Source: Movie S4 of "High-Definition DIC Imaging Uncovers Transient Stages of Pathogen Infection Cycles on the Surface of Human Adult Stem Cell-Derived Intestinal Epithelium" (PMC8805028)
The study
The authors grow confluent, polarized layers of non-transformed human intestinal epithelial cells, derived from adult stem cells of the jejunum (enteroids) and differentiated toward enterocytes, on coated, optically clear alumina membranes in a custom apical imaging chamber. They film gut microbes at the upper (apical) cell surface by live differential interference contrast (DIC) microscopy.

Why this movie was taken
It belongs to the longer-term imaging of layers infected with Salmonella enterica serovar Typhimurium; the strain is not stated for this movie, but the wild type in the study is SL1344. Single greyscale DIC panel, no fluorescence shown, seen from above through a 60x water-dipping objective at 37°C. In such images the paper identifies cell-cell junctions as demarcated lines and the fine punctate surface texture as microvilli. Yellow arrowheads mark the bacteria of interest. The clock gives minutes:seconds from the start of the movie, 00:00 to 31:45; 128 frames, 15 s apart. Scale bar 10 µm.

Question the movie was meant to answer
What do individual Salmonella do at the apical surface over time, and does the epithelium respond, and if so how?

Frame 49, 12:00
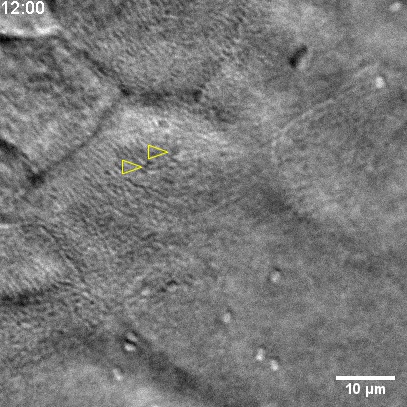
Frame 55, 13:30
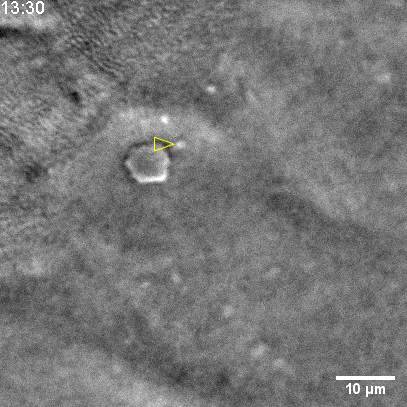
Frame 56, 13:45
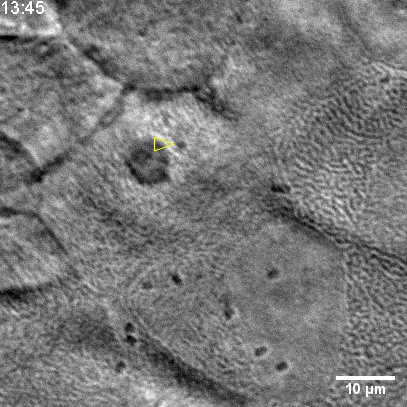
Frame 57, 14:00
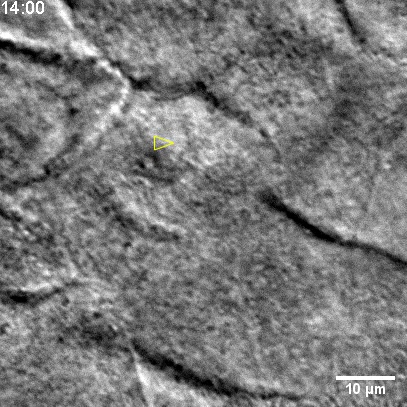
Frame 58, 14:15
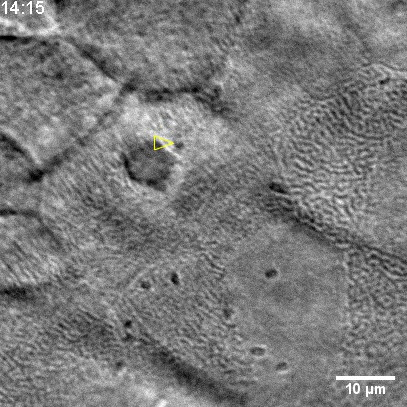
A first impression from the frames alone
The ruffle behaves much like a bleb: fast, smooth, sharply rimmed and gone in about two minutes. Frames: a small crescent at 12:45 becomes a patch about 6 µm wide in one 15 s interval, then a single closed polygonal mound of 7-9 µm with a smooth interior. It is reduced to mottling by 15:00. No multiple moving folds are resolved. Established: Salmonella ruffles are driven by Rho GTPases and Arp2/3 actin and commonly last longer; blebs driven by pressure grow in tens of seconds and retract within a minute or two. Inference: it may be an unusually brief, cup-like ruffle shaped by the brush border, or membrane lifting off its cortex after local injury by the secretion apparatus. The second would connect naturally with the later swelling of the whole cell.

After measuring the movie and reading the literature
Brief closed-rim Salmonella ruffle, not a clear bleb
In one filmed event, a Salmonella bacterium on a human gut cell raises a compact, sharply edged bump about 8 µm wide for about two minutes and leaves a restless patch behind; the images cannot tell a round actin ruffle from a membrane blister, though the ruffle is more likely.

The mechanism is untested. There is no actin, membrane, dye or inhibitor signal, and this is one event in one cell.

A dividing Salmonella on a human enterocyte separates into two daughters, and at 12:30-12:45 a small bright crescent appears at the left one. Within one frame it is a patch about 6 µm wide, and by 13:30 a closed, polygonal rim. It reaches about 8 µm, is still rimmed at 14:45, and has collapsed by 15:00. The first reader's timing and size are right.

Two qualifications matter. First, the operator refocused between 13:15 and 14:15: texture of the whole field jumps and the rim flips from bright to dark. The crispest view and the apparent growth across that gap partly reflect focal plane. Onset and collapse lie outside it and are real. The smooth interior is measurable (6.8-7.3 against 9.4-10.2 in nearby brush border), but a surface above focus would also look smooth.

Second, only the closed outline is gone in two minutes. For roughly ten more minutes the patch holds shifting dark and bright elements. Its frame-to-frame correlation is mostly 0.45-0.78, against 0.77-0.92 in control regions and 0.79-0.95 in the same patch beforehand. Other measures went against this: contrast and dark-pixel counts overlap before and after. Some late elements may be newly attached bacteria.

Interior shading is mixed: sloped while the mound grew, as in a dome, and near flat at 14:15-14:45. It does not separate bleb from cup.

The paper shows the mound in Fig. 3D and calls it a relatively large, transient entry structure, without discussing its shape, lifetime or a bleb. The other enteroid example, Fig. 3B, is irregular and lasts at least 4.5 min; the HeLa event is spiky and persistent. So 0 of 3 other movies repeat it, and only one of those contains an invasion.

The nearest outside paper, PMC7224572, reports smaller ruffles in polarized MDCK cells, often circular from above. In PMC10018140 ruffles retract and the brush border is not restored. What remains new is the short closed phase on a primary human enterocyte, since ruffles in non-polarized cells last from 4 min upward.

I judge a compact circular ruffle about 70% likely and a bleb about 18%. Extrusion followed some ten minutes after collapse; that is order, not cause. LifeAct with a membrane marker and dye entry at onset would decide.

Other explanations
1. Pressure-driven bleb (about 18%). For: growth in tens of seconds, smooth closed outline, short life, interior shading slope at fr 53-55, later rounding of the same cell. Against, none decisive: polygonal outline, near-flat interior at fr 58-60, multiple changing elements afterwards.
2. Large macropinosome or vacuole under the membrane after fast cup closure (about 6%; overlaps with the best explanation). Would explain the closed outline and later vesicle-like spots; needs z-sections.
3. Floating debris or a detached vesicle (about 3%). Against: it grows in place from a crescent beside the bacterium and leaves a changed patch.
4. Refocusing artefact for the whole event (under 3%). It changes polarity and sharpness at 55-58, but onset (51-54) and collapse (58-62) lie outside it.
Link to extrusion: the cell begins to bulge at about 24-25 min and rounds up by 28-31 min, some ten minutes after collapse (supplied frame sheets). Order only, n = 1; cause untested. Extrusion depends on the secretion system in the paper (Fig. S3D), which does not show membrane injury.

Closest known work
PMC8805028 (source, opened): the same event, named a relatively large transient entry structure. Left over: its outline, growth and collapse times, and the agitated patch afterwards.
PMC7224572 (opened), nearest outside the source: polarized MDCK ruffles smaller and often circular from above; non-polarized ruffles last 4 min to over 24 min; mouse gut entry is discreet. Same: compact round structure on a polarized surface. Differs: actin imaged; cell line or mouse; no 2 min closed rim in the passages read. It cites Jepson 2001 (not opened) for altered ruffle shape.
PMC10018140 (opened): live actin in polarized MDCK; ruffle 90-120 s after adhesion, ended in under 20 min, brush border not restored; blebbistatin enlarges ruffles and blocks retraction. Same: lasting surface change after retraction. Differs: slower, actin-labelled.
PMC11183102 (opened): ruffle, then reticular actin.
PMC11006906 (opened): membrane reservoirs feed ruffles; not about shape.
PMC12239579 (opened): same group, enteroids; no entry-structure passage found.
One bleb search returned no Salmonella-induced epithelial apical bleb; this is not proof of absence.

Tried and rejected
Texture measured at a misplaced centre was discarded and repeated. Band-passed contrast and dark-pixel count overlap before and after, because bacteria lay in the patch beforehand, and do not support a lasting change; only frame-to-frame correlation and the images do. The edge finder returns radii where no rim exists (fr 45, 61, 62), so those were not used, and its size at fr 52 was not used because the spread is wide. Interior shading is mixed: sloped at fr 53-55, near flat at fr 58-60, so it does not decide dome against cup. All 40 tool calls are used; no further test could be run at revision.

